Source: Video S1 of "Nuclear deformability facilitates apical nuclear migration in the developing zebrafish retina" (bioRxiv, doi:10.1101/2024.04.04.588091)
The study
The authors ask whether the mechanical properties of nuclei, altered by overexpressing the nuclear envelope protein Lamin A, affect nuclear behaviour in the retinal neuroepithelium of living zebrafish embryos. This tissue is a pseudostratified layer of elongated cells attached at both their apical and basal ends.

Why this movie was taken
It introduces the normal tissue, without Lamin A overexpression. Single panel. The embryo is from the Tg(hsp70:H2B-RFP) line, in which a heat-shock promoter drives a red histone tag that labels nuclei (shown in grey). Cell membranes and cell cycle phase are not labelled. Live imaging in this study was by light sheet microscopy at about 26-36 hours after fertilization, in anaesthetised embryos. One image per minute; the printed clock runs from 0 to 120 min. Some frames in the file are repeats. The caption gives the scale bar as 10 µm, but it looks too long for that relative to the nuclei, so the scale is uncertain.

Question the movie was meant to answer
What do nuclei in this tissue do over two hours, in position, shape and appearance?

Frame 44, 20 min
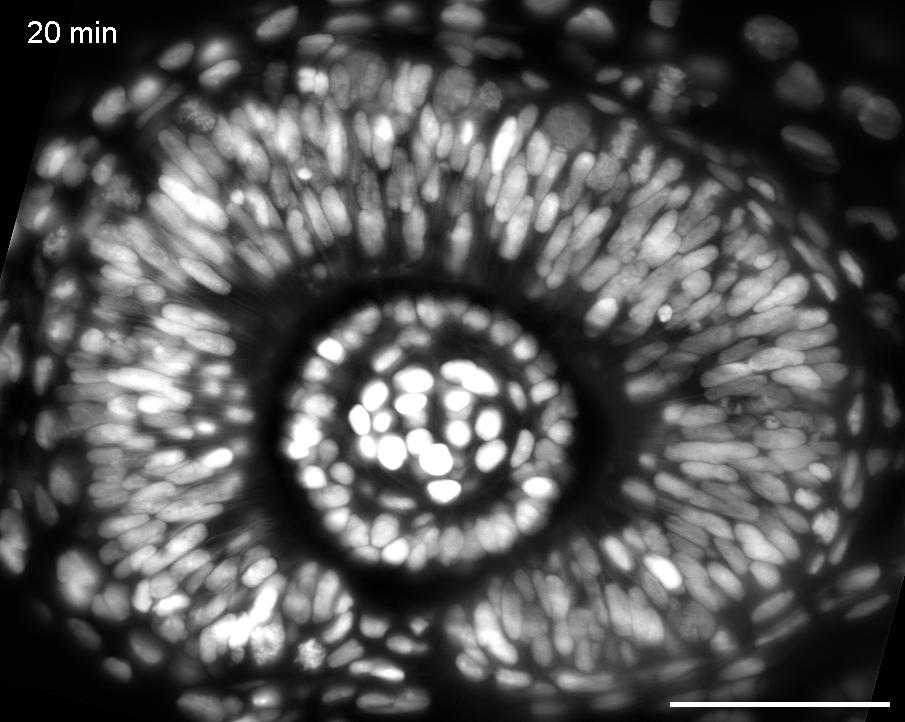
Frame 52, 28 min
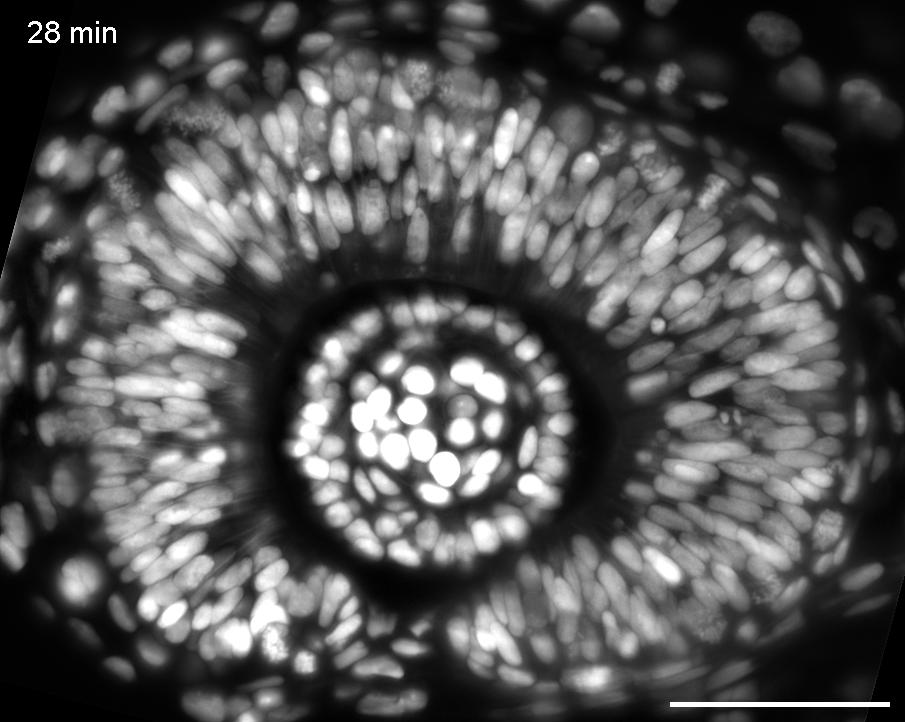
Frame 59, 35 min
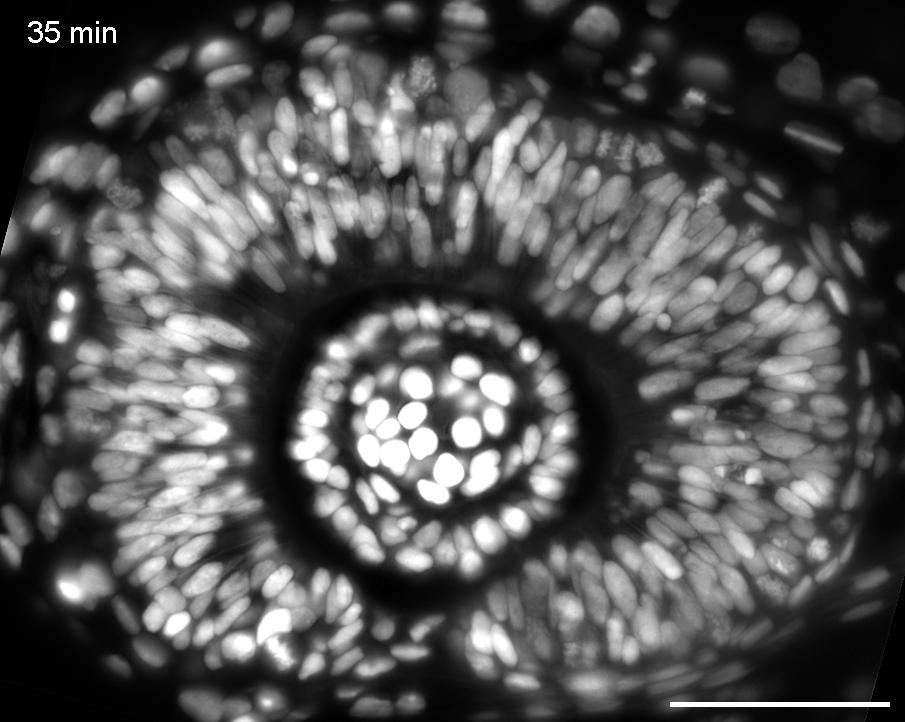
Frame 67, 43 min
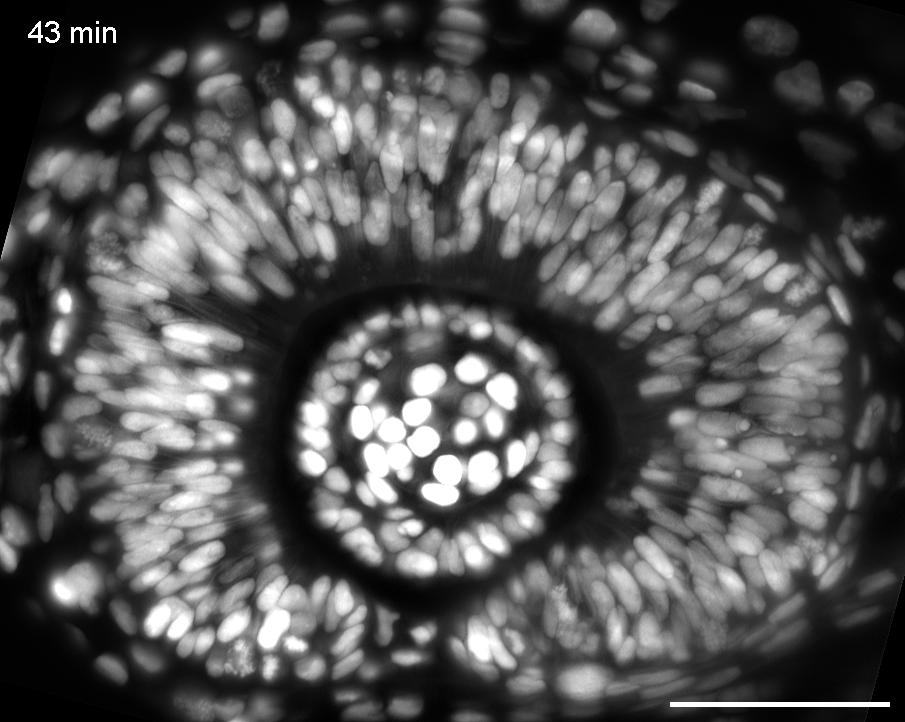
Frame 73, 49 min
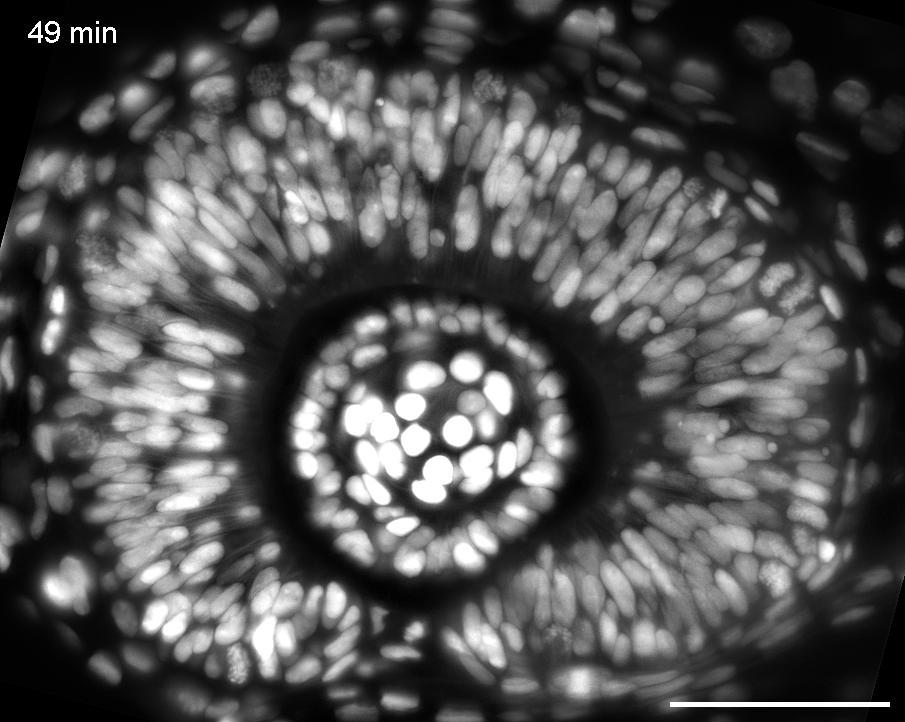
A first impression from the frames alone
An interphase nucleus bends into a crescent around a mitotic neighbour, then becomes plump again. The frames show a very bright nucleus cupping the mitotic cell by about 26-35 min. It loses the crescent by 38 min, before the neighbour's chromosomes separate, and is plump at 43 min. In other cells, low Lamin A goes with softer nuclei, and mitotic rounding can press on neighbours. My inference is that a dividing cell may work as a natural indenter here, giving a readout of nuclear stiffness in living tissue. Recovery before anaphase is odd if the load was still present, so plane drift or active shape change must be considered.

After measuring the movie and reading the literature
One nucleus wraps around a dividing neighbour
In one image plane of a fish retina, one bright nucleus bends into a cap over a neighbour that is already dividing, becomes plump again one to three minutes before that neighbour's chromosomes are seen apart, and later passes between the two daughters to the outer surface.

Limits first. This is one nucleus in one plane, with no membrane label, no z-stack and no cell-cycle marker. Contact, force and stiffness cannot be tested, and a test for local change of plane was not clean.

The shape change itself is there. A bright nucleus beside the choroid fissure is a straight ellipse to frame 44, spreads a lobe over a neighbour's chromatin at 49-50, caps it at 51-60 and is plump from about 62. Solidity falls from about 0.94 to 0.85-0.89 at 51-54 and returns to 0.945-0.955 at 61-62; a control nucleus has 5th percentile 0.907, and 6 of 10 crescent frames fall below it. Four frames outside the crescent also do. The face towards the chromatin is concave in 8 of 10 frames at 51-60 and convex in 5 of 5 at 61-65.

The whole region shows no focus jump, but with both cells left out the tissue to the right and above changes sharply at 49-50, when the lobe appears. It is steadier through 51-60, so the crescent persists in a fairly stable plane. I give a section effect about 25%.

Following the nucleus longer changes the reading. It was moving apically before it bent, while the neighbour was already in prophase or prometaphase; it slows at frames 48-68, passes between the daughters, slows again beside a second dividing neighbour at 81-88, and rounds at the apical surface by 97-108. The simplest account, about 60%, is that a soft moving nucleus moulded over a rounded cell in its way. The proposed natural indenter is weaker: the nucleus may do the pushing, and a smooth dim body lies between crescent and plate on one side.

Recovery leads visible separation of the chromosomes by 1-3 min, and at frame 61 the nucleus steps back about 5 px. Unloading or a plane change would explain it; recovery under a constant load is not shown.

The event looks uncommon: 0 of 15 other mitotic figures have a clear crescent beside them, and 0 of 5 other movies repeat it. The paper already says that low Lamin A permits extreme deformation, mostly in G2 apical migration, and plots G2 shape fluctuation in Figs 3J and S4E; Fig S1C shows a control nucleus bent in S phase. Nothing found there names a mitotic cell as the obstacle. What is left as new is one example, and the idea that dividing cells hold up the next arrivals has about a 10% chance on this evidence.

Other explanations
1. Change of section or local tilt through a bent 3D nucleus: about 25%. For: no z-stack; local correlation 0.747 and 0.781 at 49-50; nucleus shifts about 5 px at 61; section area rises 14%; a dim trailing part fades at 51-58. Against: no global jump; local correlation above the crescent is 0.93-0.97 at 52-57 except 0.907 at 55, so the shape persists in a steady plane.
2. Two bright nuclei overlapping, hidden by saturation: about 8%. For: the lobe appears in 2 min. Against: area does not double; one smooth nucleus leaves.
3. Active bending unrelated to contact: about 5%. Against: the concave face looks at the neighbour. No direct test.
Remainder about 2%.
Within the 60%, the driver is open: the rounding cell may push (first reader's natural indenter) or the arriving nucleus may. The neighbour was in prophase or prometaphase by about frames 40-47, before bending at 49-50, which leans towards the arriving nucleus, but nothing measures force.
Recovery before anaphase: a 1-3 min lead, with the nucleus stepping back at frame 61. Unloading by retreat or a change of plane would both do; elastic recovery under constant load is not shown.

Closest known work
Nearest: source preprint 10.1101/2024.04.04.588091 (opened). Same: zebrafish retinal nuclei deform during apical migration in a crowded tissue. Different, and all that is left as new: one example in which the apparent obstacle is a mitotic cell.
PMC9376816 (opened): cultured nuclei form transient invaginations around posts and keep overall shape; the obstacle is artificial and the effect depends on Lamin A/C.
PMC7615048 (opened): model of deformable migrating nuclei in fly wing disc, nuclei held convex.
PMC12063663 (opened, passages): 3D nuclear packing in zebrafish retina; no crescent around a mitotic cell in those passages.
Not opened: PMC7538155, PMC2791877, PMC4309187, PMC7423972.

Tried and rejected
Global focus or stage jump: rejected. Local plane change: tested and NOT rejected. Metaphase plate width as an anaphase clock: failed, the plate merges with the bright nucleus; timing is by eye. Concentric fit to the mitotic cell: claim withdrawn (centre offset 7-19 px). Second control nucleus: lost. Threshold 190: merges with neighbours. Survey of other mitoses: 0 of 15 clear crescents, single frames, by eye.

